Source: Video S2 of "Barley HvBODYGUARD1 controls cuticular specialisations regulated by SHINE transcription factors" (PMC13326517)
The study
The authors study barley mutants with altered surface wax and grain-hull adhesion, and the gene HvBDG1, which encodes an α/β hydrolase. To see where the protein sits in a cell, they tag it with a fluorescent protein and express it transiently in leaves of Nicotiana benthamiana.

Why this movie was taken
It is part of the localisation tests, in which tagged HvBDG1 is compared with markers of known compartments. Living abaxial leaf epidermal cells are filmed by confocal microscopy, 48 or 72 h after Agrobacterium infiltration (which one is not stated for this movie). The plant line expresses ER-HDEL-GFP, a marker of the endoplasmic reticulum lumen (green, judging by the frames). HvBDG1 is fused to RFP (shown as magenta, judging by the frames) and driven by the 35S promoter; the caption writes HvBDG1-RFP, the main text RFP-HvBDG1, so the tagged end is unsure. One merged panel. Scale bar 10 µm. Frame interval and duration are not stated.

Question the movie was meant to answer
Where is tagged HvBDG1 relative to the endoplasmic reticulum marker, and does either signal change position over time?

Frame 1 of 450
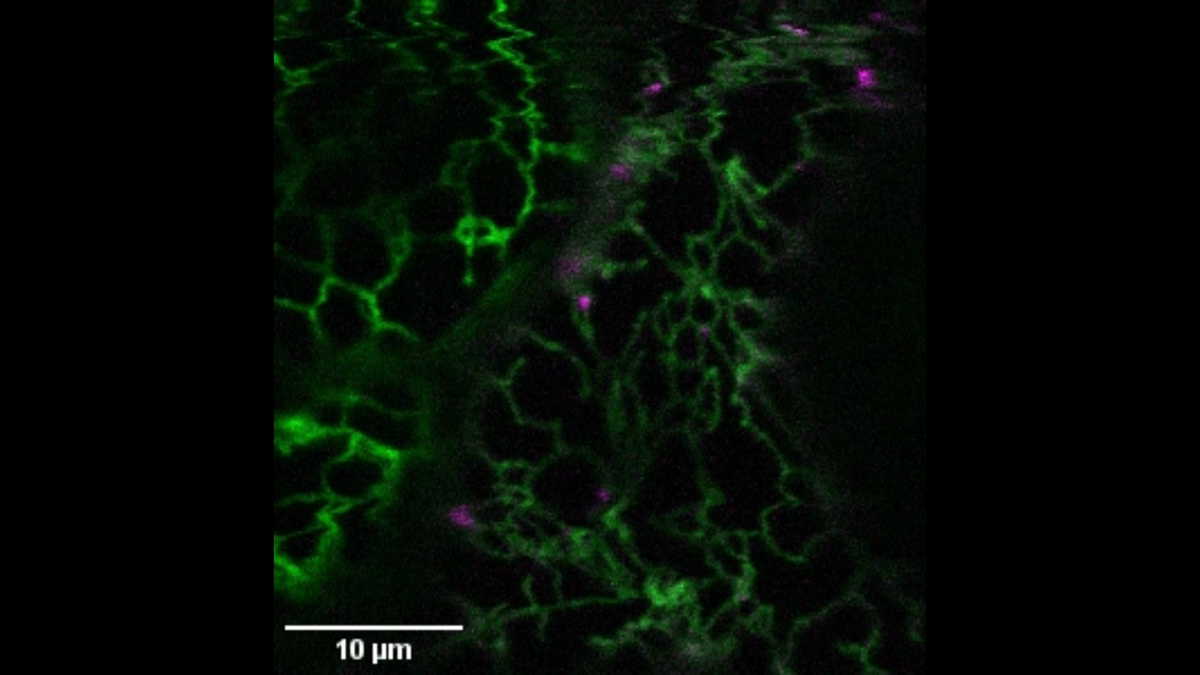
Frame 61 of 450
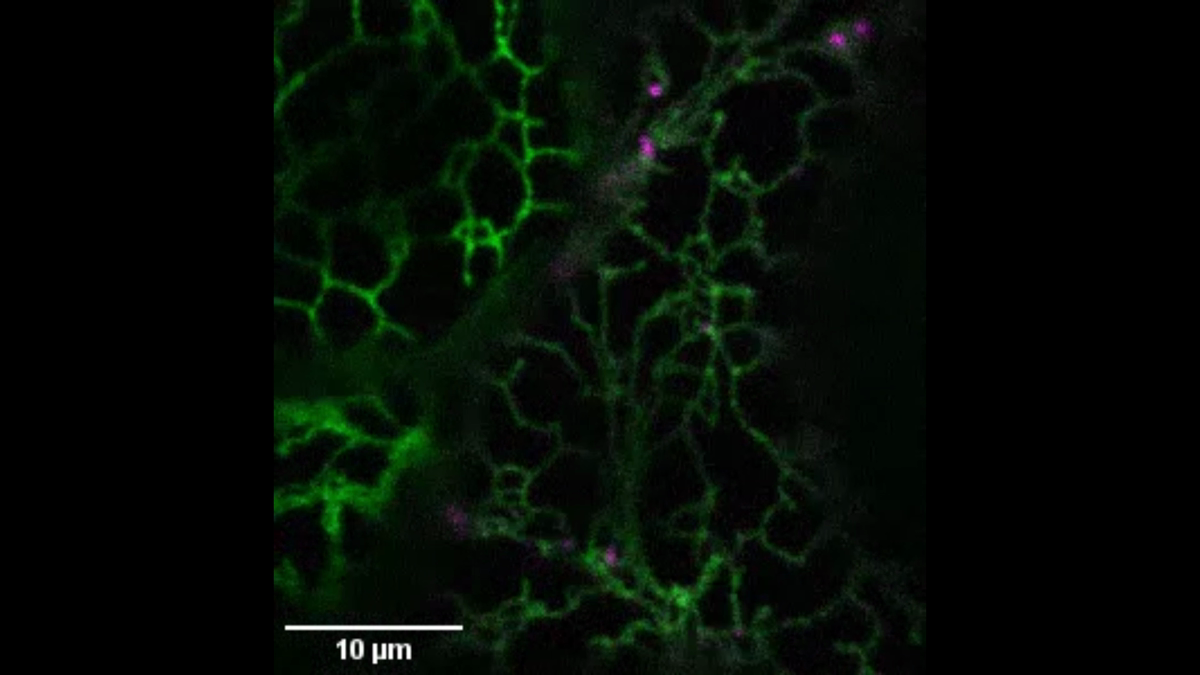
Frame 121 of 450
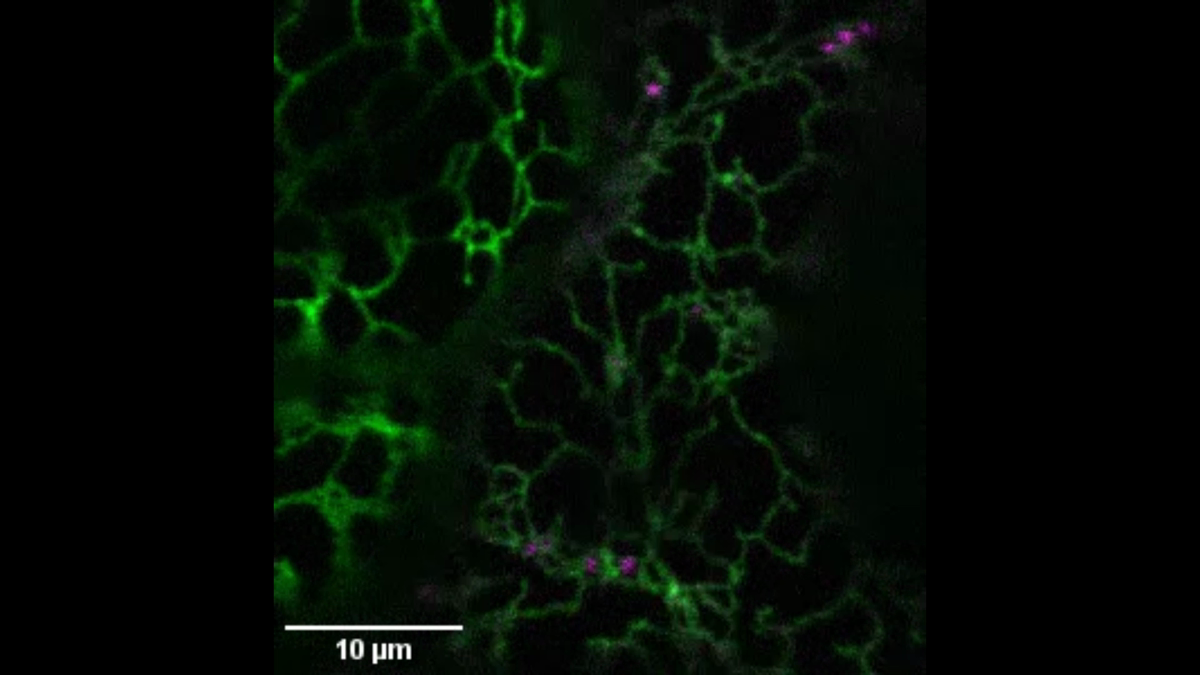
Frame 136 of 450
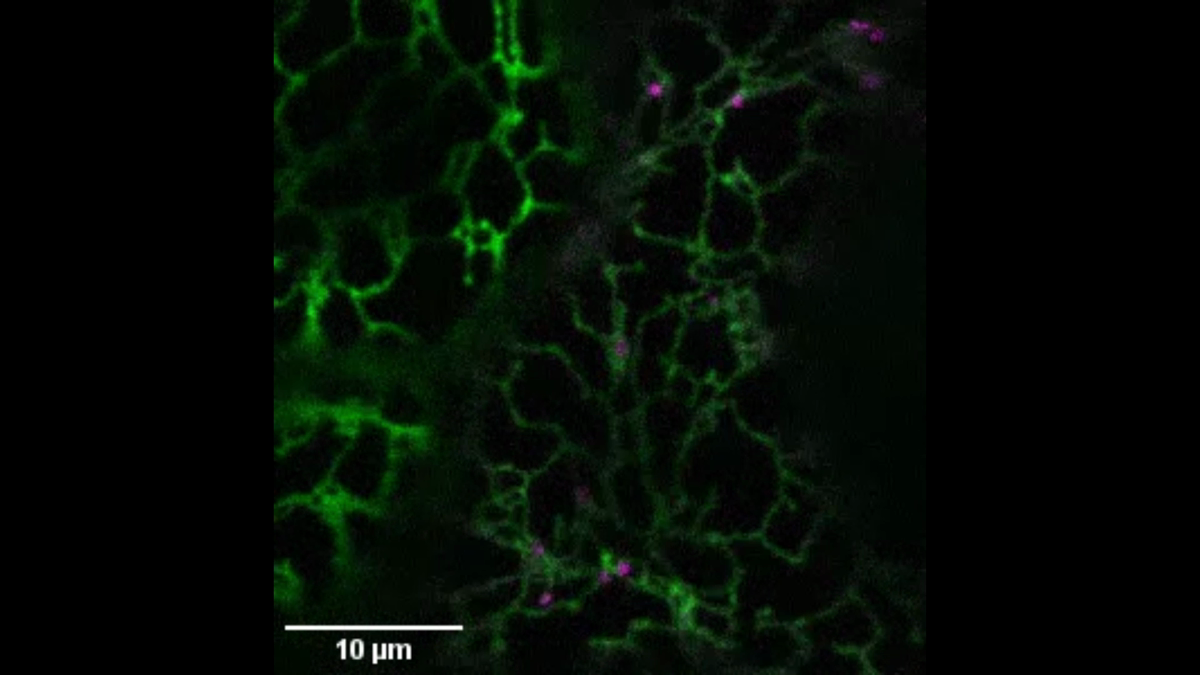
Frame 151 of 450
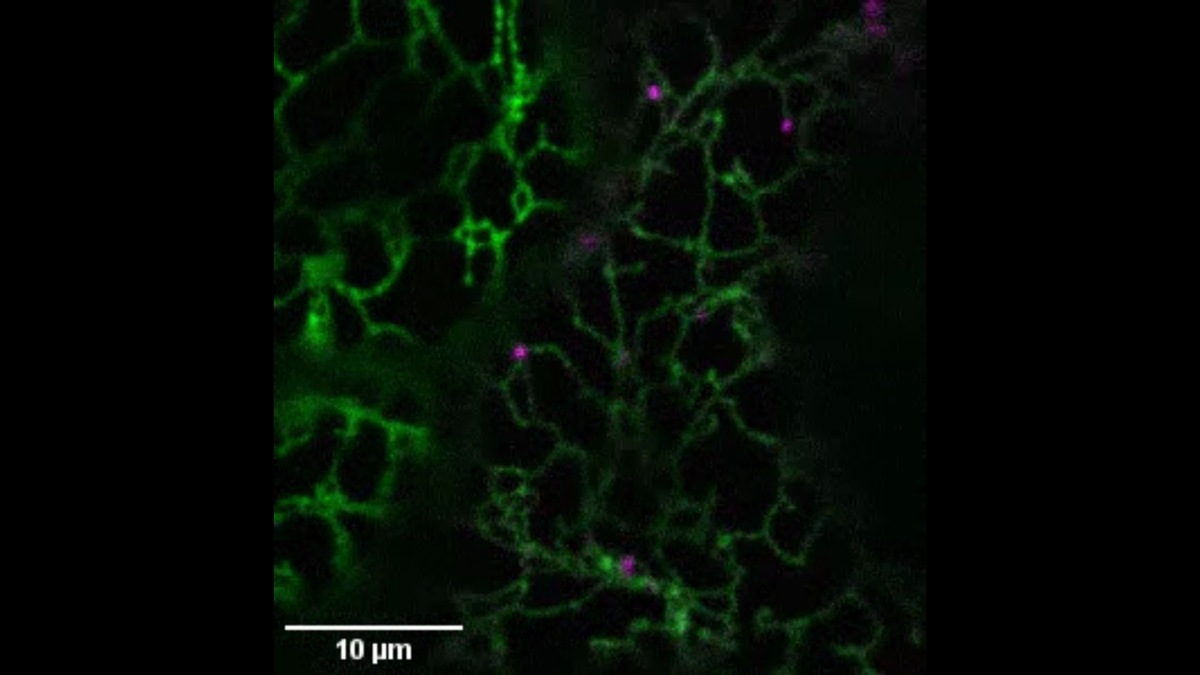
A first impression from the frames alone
One spot at the cell border is emptied and then reoccupied by an HvBDG1-RFP body. Seen: a dim body occupies nearly the same border position in frames 1-63. Brighter bodies shift down the border toward it around 76-101. The spot looks empty around 113-138. A body appears about 1.5-2 µm away at 151, returns to about the original position by 217 and stays, fading, into the 300s; a bright one appears about 2 µm away at 439. The notes treat these as separate episodes. Inference: return to the same place suggests a fixed docking site, perhaps an ER-plasma membrane contact or ER exit site, more than random stopping. It could also be one body moving in and out of focus.

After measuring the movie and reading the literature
Two tagged bodies pause at one cell-edge spot
At one spot near the edge of one leaf cell, a blurred protein-labelled body faded and a second, probably different, body later slid in and paused; this single return is no more than chance would give, so it does not show a docking site.

HvBDG1-RFP marks the ER faintly and small bodies brightly. The first reader saw one body at the border of the expressing cell disappear and another take its place, and suggested a docking site. What could decide that, z-stacks, a frame interval and a contact-site or exit-site marker, does not exist here.

The movie has 30 acquisitions, each held for 15 video frames, with negligible drift. The event occurs once, at one spot in one cell. A broad, dim signal occupies the spot in acquisitions 1-4 and fades by about 7. No body is detected there until 15, a longer gap than reported. The next visitor is already 1.9 µm up the border at acquisition 7 (frame 91). It dims for three acquisitions without vanishing, slides to the spot at 15 and stays to 23. The mean positions differ by 0.07 µm, although the first, blurred occupant is located only to about 0.4 µm in single frames.

Two bodies are more likely than one. In acquisition 7, residue and newcomer coexist; the residue is 2.7-3.8 SD above the later empty level at five of five green-subtraction settings. During the dim phase, 3 of 3 values exceed every earlier value at the approach point. Still, coexistence rests on one time point, and the first occupant is never sharp and falls below threshold at 2 of 8 detection settings.

The return does not indicate a site. It is one pair among 21 dwell episodes, where chance gives about one (P=0.62); other choices give P from 0.12 to 1.0. Two to five pairs would have been needed, so the test cannot exclude a site either. In Video S1 some settings give more returns than chance and others give none or fewer. I treat it as inconclusive.

Fading with blur suggests that bodies leave the focal plane, but this is inferred: only 1 of 8 long dwell episodes, the one here, shows it strongly. Cause is untested throughout.

The paper reports mobile bodies moving along ER and, separately, possible ER-plasma membrane contacts; I found no return analysis in the text, Fig. 2 or supplement passages. The Fig. S9 image could not be opened. Cortical pausing of plant organelles is known, as are stable SYT1 contacts in these cells.

My reading: successive bodies pausing on one peripheral track, in one cell. Low interest.

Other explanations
1. One body leaving and re-entering focus, no second visitor (about 12%). For: the first occupancy is blurred; the approach-site signal dims and recovers in place (acq 8-13). Against: two signals coexist at acq 7 (1 time point), and the second occupant moves in from 1.9 µm away. Survives only if the newcomer left unseen and the first body resurfaced at the approach point.
2. A fixed docking site, such as an ER-plasma membrane contact or ER exit site (about 8%). For: close co-location, a 9-acquisition second dwell, and some Video S1 settings with excess returns. Against: no excess over chance in the main movie; no marker; about 2.4 µm from the stable ER tubule end.
3. Strand geometry: a fold or corner of peripheral cytoplasm that slows passing bodies (about 7%). For: haze-filled strand and final shift toward the wall. Not tested directly.
4. Threshold effect: the first occupancy is haze or a cluster, not a body (about 3%). For: FWHM 1.05-2.1 µm, lost at 2 of 8 settings. Against: a clear fall and return of raw signal.
Drift, repeated frames or bleaching as the whole cause: rejected.

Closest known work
Nearest opened: PMC3402901 (passages), a review of stop-and-go Golgi movement and of RNA granules, Golgi, peroxisomes and mitochondria pausing at cortical microtubules, citing Nebenführ 1999, Crowell 2009 and Hamada 2012. Same: organelles pause at cortical places. Left as new: only that one pair of HvBDG1 bodies paused at nearly the same point.
PMC13680970 (opened in passages): runs and pauses of organelles in N. benthamiana epidermis; says normally only small local ER nodes are immobile. Differs: other organelles.
PMC5100027 (opened in passages): SYT1 on stable, immotile ER-plasma membrane contact spots in N. benthamiana epidermis. It shows that candidate fixed sites exist; it does not describe HvBDG1 bodies returning to them in what I read.
PMC5853478 (opened in passages): ER-Golgi tether AtCASP. Same: body-ER link; differs: HvBDG1 bodies lack the Golgi marker.
Title and abstract only: PMC6853982 (autophagosomes at ER-plasma membrane contacts), PMC10656550 (Golgi patches on cortical microtubules).

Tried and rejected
Drift and repeated frames: a 15-fold hold, drift too small to matter. Bleaching alone: the control body falls only 100 to 81 (acq 15-23) while the spot falls 61 to 22.
Returns in the main movie: no excess at 0.3, 0.5 or 1.0 µm under the body-position and ER nulls, nor at eight detection settings, two of which lose the event.
Returns in Video S1 (29 time points, distances in pixels because the scale was unknown). First version, dwell >=3: 64 against 29.0 and 36 against 21.4 at 2 px (gaps 3, 6; P<0.01), 93 against 60.0 at 3 px gap 3, but P=0.09 at gap 6 and none at 5 px. Second version, with longer bridging of missed detections: with 1.5 px jitter and an empty gap required, 12 against 5.3 (P<0.005), 19 against 9.7 (P=0.02), 7 against 2.7 (P=0.035), 11 against 5.8 (P=0.065); without jitter the same four give P=0.10-0.26; without an empty gap P=0.06-0.58 with jitter, and observed below null without it. So S1 is inconclusive, and part of it leans toward re-used places. Seeding 25 returns raised the count from 26 to 45: the counter responds.
Blur-with-fading as a general behaviour: not found, 1 of 8 long episodes. The most re-used map position, (372,88), is one slowly shifting body, not a return.

